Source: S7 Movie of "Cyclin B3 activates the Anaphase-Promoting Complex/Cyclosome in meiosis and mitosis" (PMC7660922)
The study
The authors use Drosophila eggs, early embryos and cultured D-Mel cells to ask how Cyclin B3, a partner of the kinase Cdk1, relates to the Anaphase-Promoting Complex/Cyclosome (APC/C), a ubiquitin ligase that triggers chromosome segregation.

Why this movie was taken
It is part of the basic description of where the APC/C is found through the cell cycle. It shows a living syncytial embryo, in which many nuclei share one cytoplasm and divide about every 10 min. No mutation or treatment is mentioned for this movie. Left panel: GFP-APC3 (green), an APC/C subunit expressed under the polyubiquitin promoter. Middle: H2A-RFP (magenta), a histone marking chromosomes. Right: merge. Spinning-disk confocal; 25 sections of 1 µm were collected per time point, but whether the frames are projections is not stated. The printed clock runs from -05:00 to 22:45, apparently min:s, which gives about 15 s per frame; what time zero marks is not stated. Scale bar 10 µm.

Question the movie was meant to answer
Where is GFP-APC3 relative to the nuclei and chromosomes, and does its distribution change as the nuclei go through the division cycle?

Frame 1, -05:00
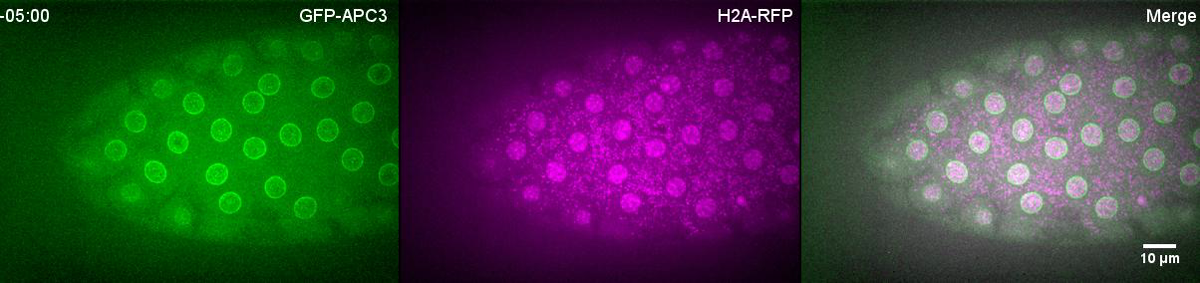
The embryo is a syncytium: its nuclei lie in one shared cytoplasm at the surface and divide nearly in step, alternating DNA replication and mitosis with almost no gap phases. Cdk1 with its cyclins drives each nucleus into mitosis. The APC/C then ubiquitinates securin and mitotic cyclins, so that sister chromatids separate and nuclei return to interphase. GFP-APC3 reports where one subunit of this ligase sits, though not whether the ligase is active, while H2A-RFP marks chromatin. The movie asks whether APC3 moves as the envelope and chromosomes reorganise.

The nuclei are now in late interphase or early prophase: H2A-RFP fills round nuclei about 6–7 µm across with mildly uneven chromatin, and no separate condensed chromosomes or metaphase plates are visible. GFP-APC3 concentrates in a thin, continuous ring around each nucleus, at or next to the nuclear envelope, so the envelope appears largely intact. APC3 inside the ring is only modestly above the cytoplasm, by about 20% in most nuclei, partly perhaps as blur from the rim, and does not trace the chromatin. Nuclei lie about 10 µm apart, near 6 per 1000 µm². Cycle 14 embryos hold roughly 25–50 per 1000 µm² (PMC1794437) and each division about doubles the number, so this is probably cycle 12, although a dense cycle 11 is possible. The cytoplasmic H2A-RFP specks are probably maternal histone stored on lipid droplets, as known in fly embryos (PMC6089599), although yolk autofluorescence could contribute.

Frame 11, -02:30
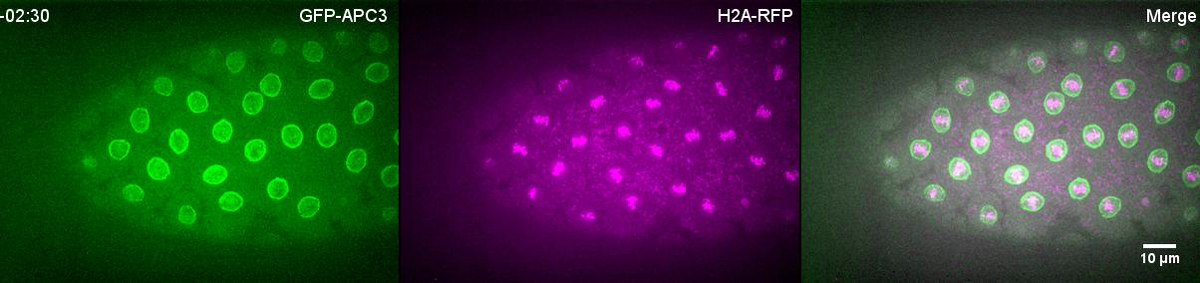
The nuclei go from late interphase or prophase into prometaphase in 2.5 min, nearly in step, as expected when Cdk1 activity rises through a shared cytoplasm. Chromatin becomes clumped by about -04:15, gathers centrally by -03:45 and forms compact plates by -03:15. By -02:30 many plates are thicker along the spindle axis and some have notched edges, but no plate has resolved into two sister sets, so these are probably chromosome arms still being aligned rather than the start of anaphase.

APC3 moves into the nuclear space as the chromosomes congress: its signal inside the rim climbs from about -04:00, peaks near -03:00 at roughly one and a half times the cytoplasmic level, and is just starting to fall by -02:30. The cytoplasmic signal dips slightly meanwhile, so APC3 probably flows in from the cytoplasm once the envelope becomes permeable and is retained around the forming spindle. It does not outline the plates, which at first are dimmer in APC3 than the space beside them. The rim also brightens and persists, and by -02:30 is stretched into ovals roughly perpendicular to the plates. This fits the spindle envelope, membranes known to surround the spindle in fly syncytial mitosis. APC3 is thus close to the spindle before anaphase, though its location cannot show when the ligase becomes active.

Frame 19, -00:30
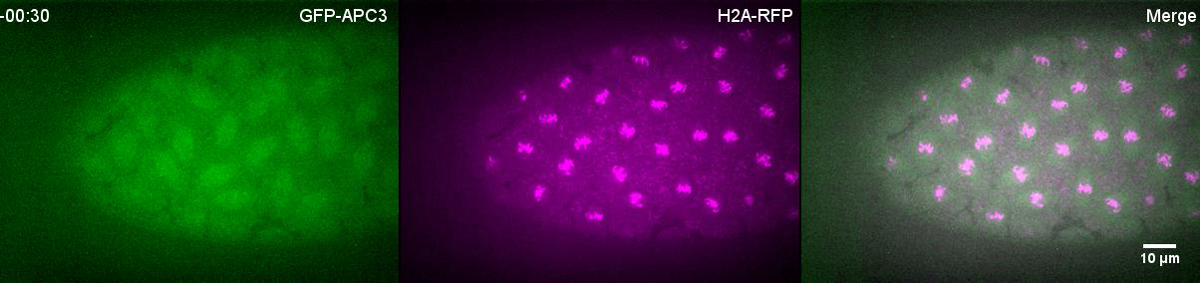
APC3 leaves the nuclear rim while the chromosomes are still at mid-spindle. The rim stretches along the spindle axis, turns patchy by about -01:45, fades through -01:15 and is gone by -00:45. A diffuse, spindle-shaped zone of APC3 remains, only modestly above the cytoplasm and brightest in its middle, around the plate. The chromosomes stay sharp in H2A-RFP, so focus drift is an unlikely cause. Mitotic phosphorylation probably dismantles whatever holds APC3 there, perhaps pore or lamina components. Spindle-envelope membranes are known to persist in fly embryos, so APC3 may be released from membrane that remains; without a membrane marker, the movie cannot tell. The cytoplasmic signal also rises by about 5%, reversing its earlier dip, which is consistent with dispersal from the rim and nuclear space.

The chromosomes form ragged plates with projecting arms but still have not resolved into separate sister sets, so this is prometaphase to metaphase. Loss of rim APC3 therefore precedes clear sister separation in this cycle.

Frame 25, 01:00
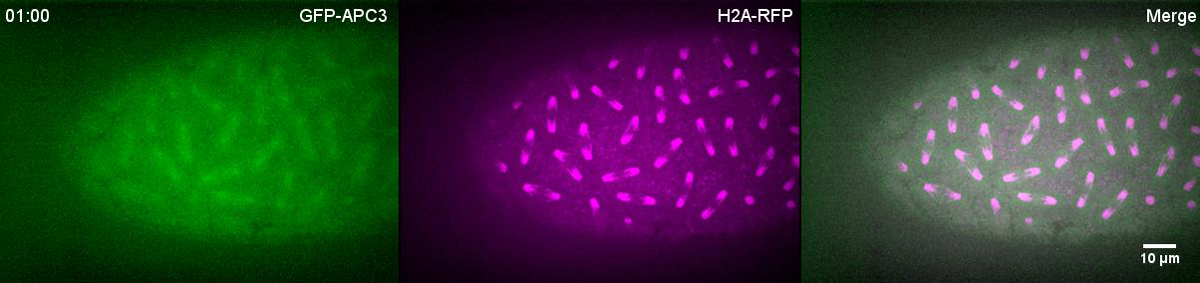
The nuclei enter anaphase, so the APC/C must by now have acted: securin destruction frees separase to cut cohesin, while cyclin loss lowers Cdk1 activity. The first H2A-RFP plates elongate and split at about 00:00, led by the nuclei farthest from the egg tip; most follow by 00:15, and a few lag, one until about 00:30. This spread of roughly 30 s within the shared cytoplasm fits a fast mitotic wave plus local differences in when each spindle is released. Time zero therefore probably marks the first anaphases. By 01:00 most sister sets are well apart, with arms trailing toward the midzone as the centromeres lead poleward.

APC3 does not return to a rim. Its faint spindle-shaped zones narrow and lengthen into streaks along the division axes. Each streak includes the region between sister sets but is brightest at or beside the separating chromosomes, where APC3 exceeds the flanking cytoplasm nearly twice as much as in the midzone. A small pool thus remains in the elongating spindle and near the chromatids; microtubule or chromatin binding, or retention by spindle-envelope membranes, could explain it. Substrate destruction coincides with mostly diffuse APC3, but the movie cannot show which pool is active.

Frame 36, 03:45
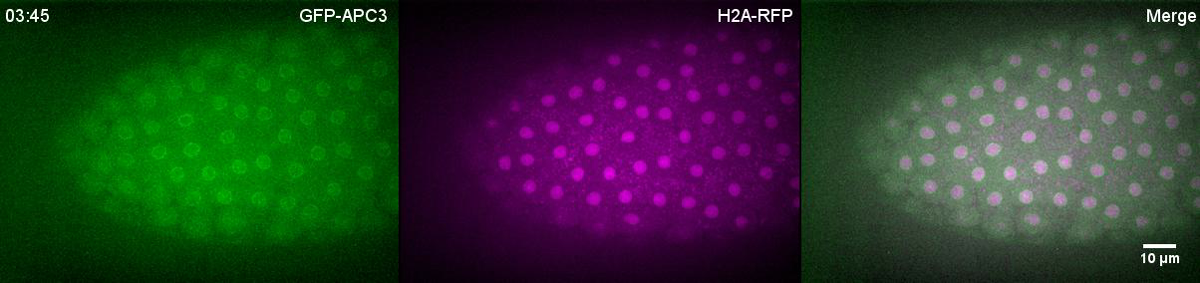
The embryo exits mitosis, and each daughter chromosome set rebuilds an interphase nucleus as Cdk1 activity falls and phosphatases reverse mitotic phosphorylation. By 01:30 most sister sets have drawn in their trailing arms, and by 02:00 they are compact masses. From about 02:15 they swell, round up and dim in H2A-RFP, fastest between 02:15 and 03:15, as expected when chromatin decondenses and nuclei import protein. At roughly 4 µm across, they are still smaller than the earlier interphase nuclei.

APC3 fades from the midzone between 01:30 and 02:45 but stays as a faint patch over each daughter chromatin mass, so it sits at or on the chromatin before any rim is visible. The patch widens with the nucleus, edges emerge near 03:15, and rings, still faint and partly filled, are visible by 03:45. Rim loss is therefore reversible and cell-cycle-linked, making bleaching an inadequate explanation. APC3 probably rebinds pores, lamina or membrane as the envelope reassembles around the chromatin. Because the rim returns well after sister separation, rim-bound APC3 is unlikely to be needed for that step, though ligase activity remains unseen.

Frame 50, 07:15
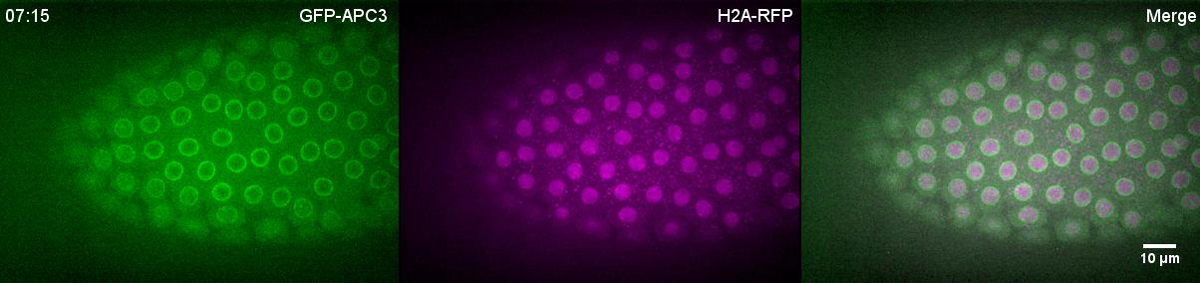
The daughter nuclei are now in interphase, growing while they presumably replicate their DNA, which in fly syncytial cycles begins almost as soon as mitosis ends. Nuclear diameter rises from about 4 to a little over 5 µm, roughly doubling the volume. H2A-RFP spreads more evenly and dims, mostly before about 05:30, as expected when chromatin decondenses and nuclei import protein. By 07:15 some nuclei look slightly mottled, but none holds clearly condensed chromosomes.

APC3 keeps accumulating at the nuclear rim: faint rings at 03:45 become distinct by 05:00 and sharp and continuous by 06:00–07:15. Because each ring brightens as it enlarges, the envelope probably gains APC3 rather than spreading a fixed amount over a larger surface. Newly inserted pores or lamina could supply binding sites, though neither is labelled. Meanwhile the faint APC3 signal inside the ring falls from about 17% above the cytoplasm to near the cytoplasmic level, so the hollow-ring arrangement emerges as the nucleus grows. APC3 enclosed with the chromatin may be diluted, exported or moved to the rim, although blur from the rim also fades as the ring widens. The return to rings supports a repeating cycle of rim association.

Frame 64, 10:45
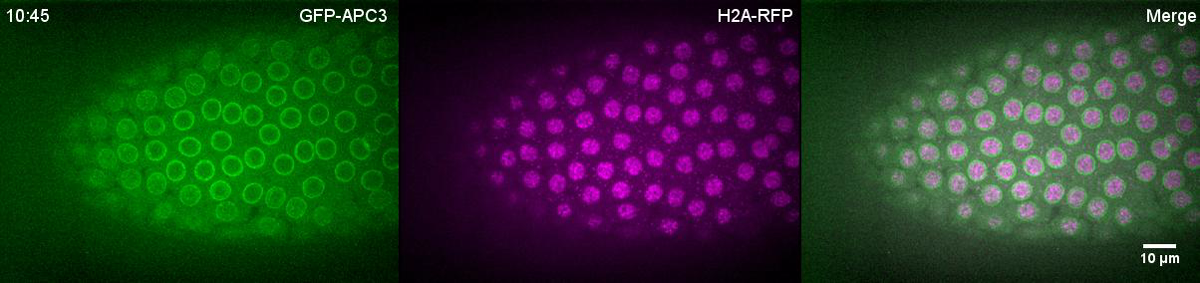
The nuclei move from interphase into prophase: their chromosomes condense while the envelope, judged by the APC3 ring, stays whole. H2A-RFP grows steadily more uneven, faintly grainy by 08:15 and plainly so by 09:00, and by 10:45 forms bright clumps separated by darker gaps in almost every focused nucleus. Rising Cdk1 activity and condensin loading probably drive this once most DNA has been copied, although neither is labelled. The nuclei also widen from a little over 5 to about 6 µm, so import presumably continues. H2A-RFP brightens too, even as the cytoplasmic level falls, which suggests compaction plus uptake of histone onto new DNA.

APC3 stays in a sharp, continuous rim that enlarges with each nucleus. It does not follow the condensing chromatin, and inside most rings it is now level with the cytoplasm. Early condensation is therefore not enough to redistribute APC3; in the previous mitosis its entry accompanied congression. Comparable clumping came about 4 min before anaphase then, so this cycle probably exceeds the nominal 10 min.

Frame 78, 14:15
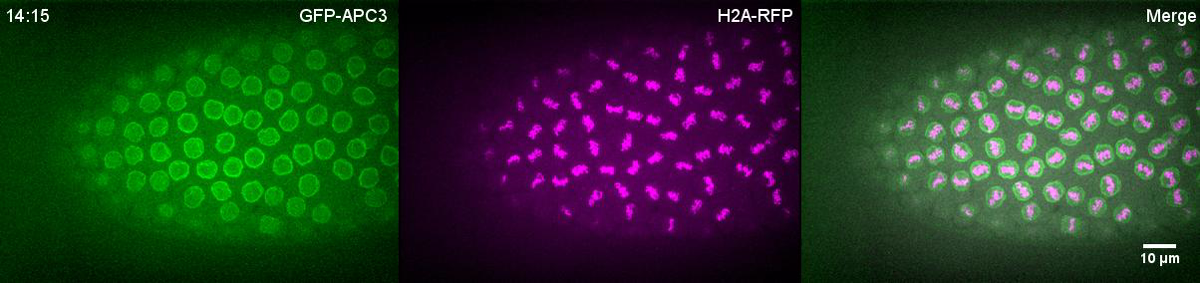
The nuclei pass from prophase through chromosome congression, repeating the earlier mitosis. Chromosomes stay clumped in most nuclei until about 12:30. At 13:00 nuclei farthest from the egg tip mostly hold plates, a few at the very tip have also narrowed, and many between lag; by 13:45 nearly all have narrow plates. This staggering fits the mitotic waves known to sweep in from near the poles of fly embryos (PMC3813724). By 14:15 the plates are thicker and ragged but, as before, unseparated, so this is probably prometaphase rather than anaphase.

APC3 is still a hollow ring at 12:00. It starts rising inside at 12:30–12:45, exceeds the cytoplasmic level by about a fifth at 13:00 and by nearly a third at 13:45, while the cytoplasmic signal dips. The plates are dimmer in APC3 than the space beside them, so this is entry into the nuclear space rather than coating of chromosomes. The rim persists and brightens but becomes angular, with bright internal lines in some nuclei, perhaps envelope folds pushed in by spindle microtubules. The repeat of entry with congression supports cell-cycle control, probably through greater envelope permeability plus retention around the spindle.

Plates recur after roughly 17 min, which suits a late syncytial cycle, because interphase is known to lengthen from about 10 min in cycle 10 to 19 min in cycle 13 (PMC6089599).

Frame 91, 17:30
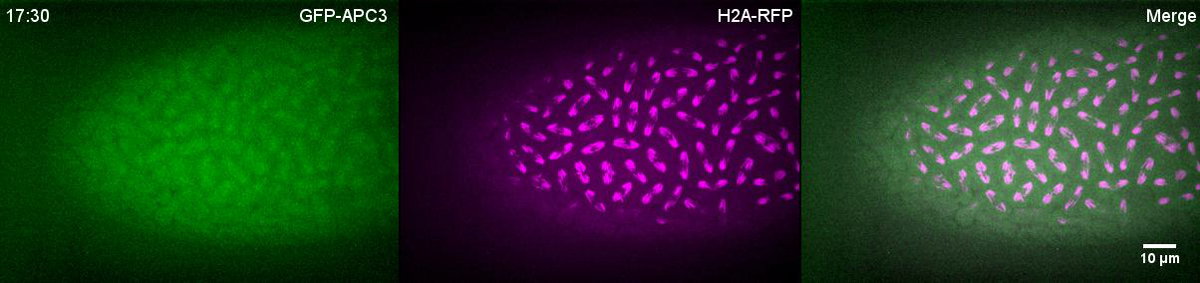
The nuclei complete a second metaphase and enter anaphase, so APC/C activity has again led to loss of sister cohesion. Plates stay ragged and unseparated until about 16:00, consistent with prometaphase at 14:15. Nuclei farthest from the egg tip split first, around 16:30, and some at the very tip follow by 17:00. Many between them are still plates then, but nearly all have separated by 17:30, with arms trailing toward the midzone. Central nuclei also congressed late, so the staggering is carried through mitosis, as expected if a wave of Cdk1 activation is followed by a wave of inactivation.

APC3 again leaves the rim first: rings are intact at 14:45, patchy at 15:15, strongest then in the lagging central nuclei, and gone by 16:00. Each nucleus loses most of its rim about 1.5 min before its own sisters part, and nuclei that lose it late tend to separate late, so local rim loss seems tied to mitotic progress. Afterwards APC3 is mostly diffuse. Its faint zones, brightest around the plates, narrow into spindle-like streaks by 17:30, and within these the signal is highest at or beside the separating chromatids. This repeat strengthens the order of rim release before sister separation, but does not show that release activates the ligase.

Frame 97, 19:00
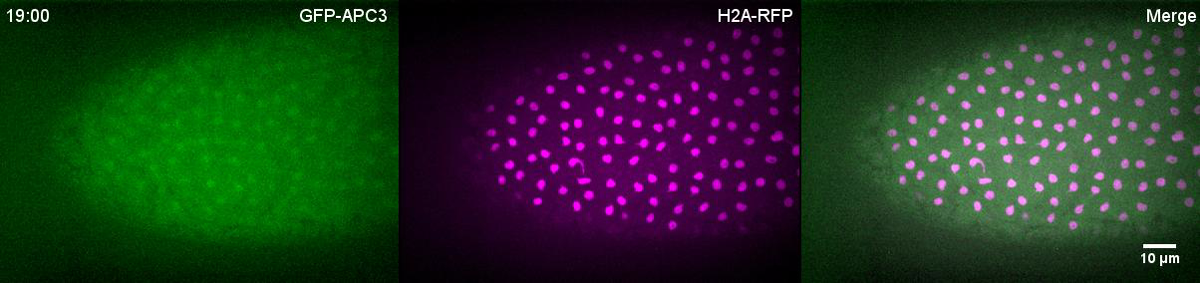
The embryo finishes its second anaphase and enters telophase. Separated sister sets shorten their trailing arms between 17:45 and 18:15, and most are compact by 18:30. By 19:00 they are rounder, and some nuclei farther from the egg tip already look slightly larger and dimmer in H2A-RFP, an early sign of decondensation, probably as falling Cdk1 activity lets phosphatases take over. Compaction comes about 2 min after the first anaphases, as in the previous division.

APC3 again passes from spindle-like streaks, which mostly fade by 18:30–19:00, to small faint patches centred on the daughter chromatin masses. No clear rims have formed, so chromatin compaction, and weak APC3 association at or near the chromatin, again precede visible rim recovery.

Segregation is not uniformly clean. One central pair keeps a thin chromatin bridge until about 18:45. In another pair a strand trails from one sister set from about 17:45 and remains as a curved tail at 19:00. These are probably lagging or entangled chromatids; with nearly all neighbours separated, a local linkage problem is likelier than a general APC/C failure.

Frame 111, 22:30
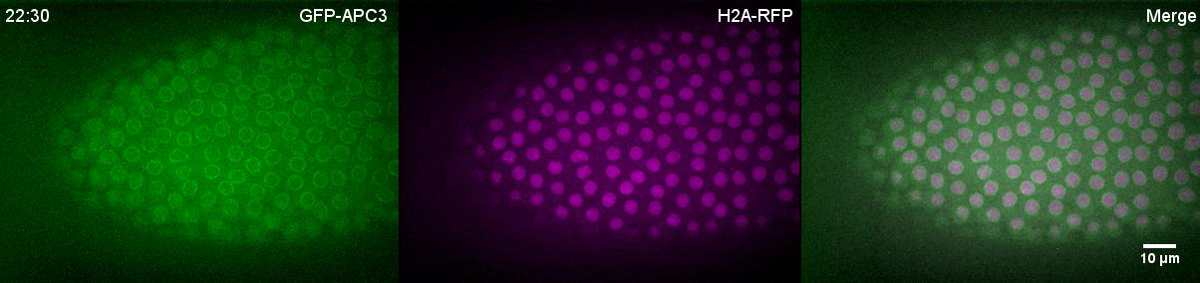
The embryo leaves mitosis a second time, and the daughter chromosome sets become interphase nuclei. H2A-RFP masses dim and round up from about 19:15, and by 22:30 they are smooth discs widened from under 3 to a little over 4 µm, as expected when chromatin decondenses and nuclei resume import.

APC3 stays as faint patches over the chromatin at first, then forms faint rims around 20:45 and distinct, complete rings by 21:15–22:30, with little signal inside. This is about 3 min after most sisters separated, as in the previous division. The rims are weaker than at the same age in the last cycle, about 15% above the cytoplasm instead of 30%, perhaps because twice as many nuclei share the APC3, although bleaching could contribute. The second return supports a repeating cycle of release in mitosis and rebinding as the envelope reforms, probably through Cdk1-dependent phosphorylation and its reversal.

The curved chromatin strand reaches from one nucleus to its sister by 20:15, so it is probably an anaphase bridge. Its far end parts from the sister by about 20:45, and the rest shortens into the first nucleus by about 21:15, leaving that nucleus lobed. The strand thus appears to be drawn in after release at one end; whether the DNA broke is unclear. APC3 forms a rim around the lobed outline, so nuclear reformation was not blocked.

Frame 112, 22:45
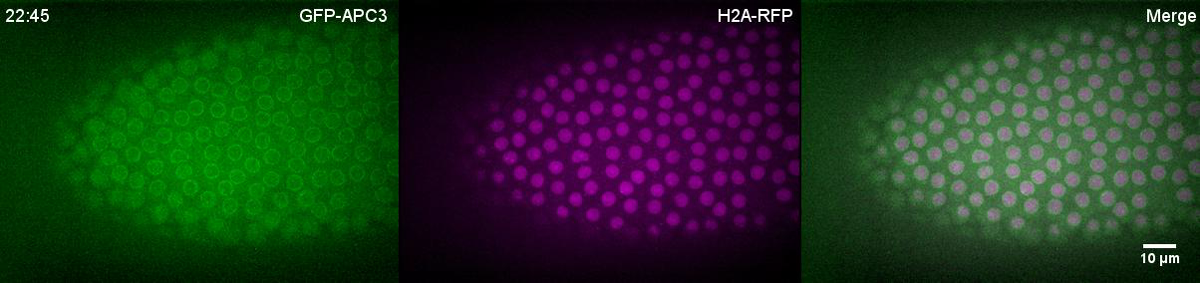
The embryo stays in early interphase, with no clear change in 15 s. The daughter nuclei remain smooth discs a little over 4 µm across in H2A-RFP, and APC3 still rings them without filling them. Growth and the replication presumed to be under way are too slow to show in one interval. The nucleus left misshapen by the bridge is still lobed, and its APC3 rim follows that outline, so its envelope has probably closed around an irregular chromatin mass that has not yet rounded up.

The movie therefore ends at the same stage as after the first division, having followed two mitoses. In both, APC3 held the rim through interphase and prophase, entered the nuclear space as chromosomes congressed, left the rim before sisters separated, lingered faintly at or near the separating chromatin and along the spindle, and returned to the rim as daughter nuclei reformed. It did not coat the chromosomes while they congressed. Nuclear density, now about 24 per 1000 µm², has risen roughly fourfold, which fits the start of cycle 14 or a dense cycle 13. APC3 location is thus tied to the division cycle, probably through envelope remodelling and Cdk1-dependent phosphorylation, but neither the binding partner nor the site of ligase activity is shown.

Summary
The embryo's nuclei share one cytoplasm and divide nearly in step, as Cdk1 drives mitotic entry and APC/C-dependent destruction of securin and cyclins permits sister separation and exit. GFP-APC3 reports the location of one ligase subunit, not its activity.

The movie follows two mitoses. APC3 ringed late-interphase nuclei at -05:00. As chromosomes congressed, from about -04:00, it rose within the nuclear space. The rim was gone by -00:45, and sisters separated around 00:00–00:30, leaving weak APC3 streaks along the spindles, brightest at the chromatids. Chromatin compacted by 02:00, then decondensed as rings returned from 03:15–03:45. Nuclei grew through interphase and condensed their chromosomes by 10:45 inside intact rings.

The sequence repeated: APC3 entry from 12:30–12:45, rim loss by 16:00, anaphase from about 16:30 to 17:30, and rings again by 21:15–22:00. First anaphases were about 16.5 min apart, longer than the nominal 10 min. With about 6, then 12–13, then 24 nuclei per 1000 µm², the embryo was probably passing from cycle 12 to early cycle 14. The movie ends in early interphase, with more numerous, smaller nuclei.

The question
GFP-APC3 sits at the nuclear rim, at or beside the envelope, in interphase and prophase (-05:00, 10:45, 22:45), and its distribution does change with the cycle. It enters the nuclear space during congression (-04:00 to -03:00; 12:45 to 13:45), when plates are dimmer in APC3 than their surroundings. It leaves the rim before sister separation (-00:45; 16:00), about 1.5 min ahead in each nucleus. In anaphase and telophase it is mostly diffuse, with faint spindle streaks and a weak concentration at or beside the separating chromatin (01:00–02:45; 17:30–19:00). It returns to the rim as nuclei reform (03:15–03:45; 20:45 onward).

The movie answers the question clearly for rim association and its repeated loss and return, but only partly for spindle or chromosome association, because those signals are weak and no spindle or membrane marker is present. It cannot show where the ligase acts.

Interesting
1. Rim loss follows each nucleus's own mitotic progress: around 15:15 the lagging central nuclei keep the strongest rims, and in both mitoses nuclei that lose the rim late tend to separate late. A Cdk1 activity wave could release APC3 locally. I am fairly confident of the pattern but not of the cause. Imaging APC3 with a Cdk1 sensor and pore and lamina markers, then blocking Cdk1, would test this.

2. Cytoplasmic H2A-RFP specks come and go with the cycle: abundant at -05:00, mostly gone by -00:30 before any nucleus had divided, partly back by 10:45, fewer again by 14:45 and scarce at 22:45. Growing nuclear number alone cannot explain this. Lipid droplets may move or release histone in mitosis, on top of bleaching or a net drawdown. Confidence is moderate for the pattern and low for the cause, since focus or yolk autofluorescence could contribute. A lipid-droplet dye, an embryo lacking H2A-RFP and photoactivated histone would separate these.

3. A probable anaphase bridge trails from one nucleus from about 17:45, parts from the sister by 20:45 and is drawn in by about 21:15, yet APC3 rims reform, one around a lobed nucleus. Envelope reassembly may not wait for complete segregation. The bridge is fairly convincing, but whether its DNA broke is unclear. Faster three-dimensional imaging with envelope and DNA-damage markers, following that nucleus into the next mitosis, would help.

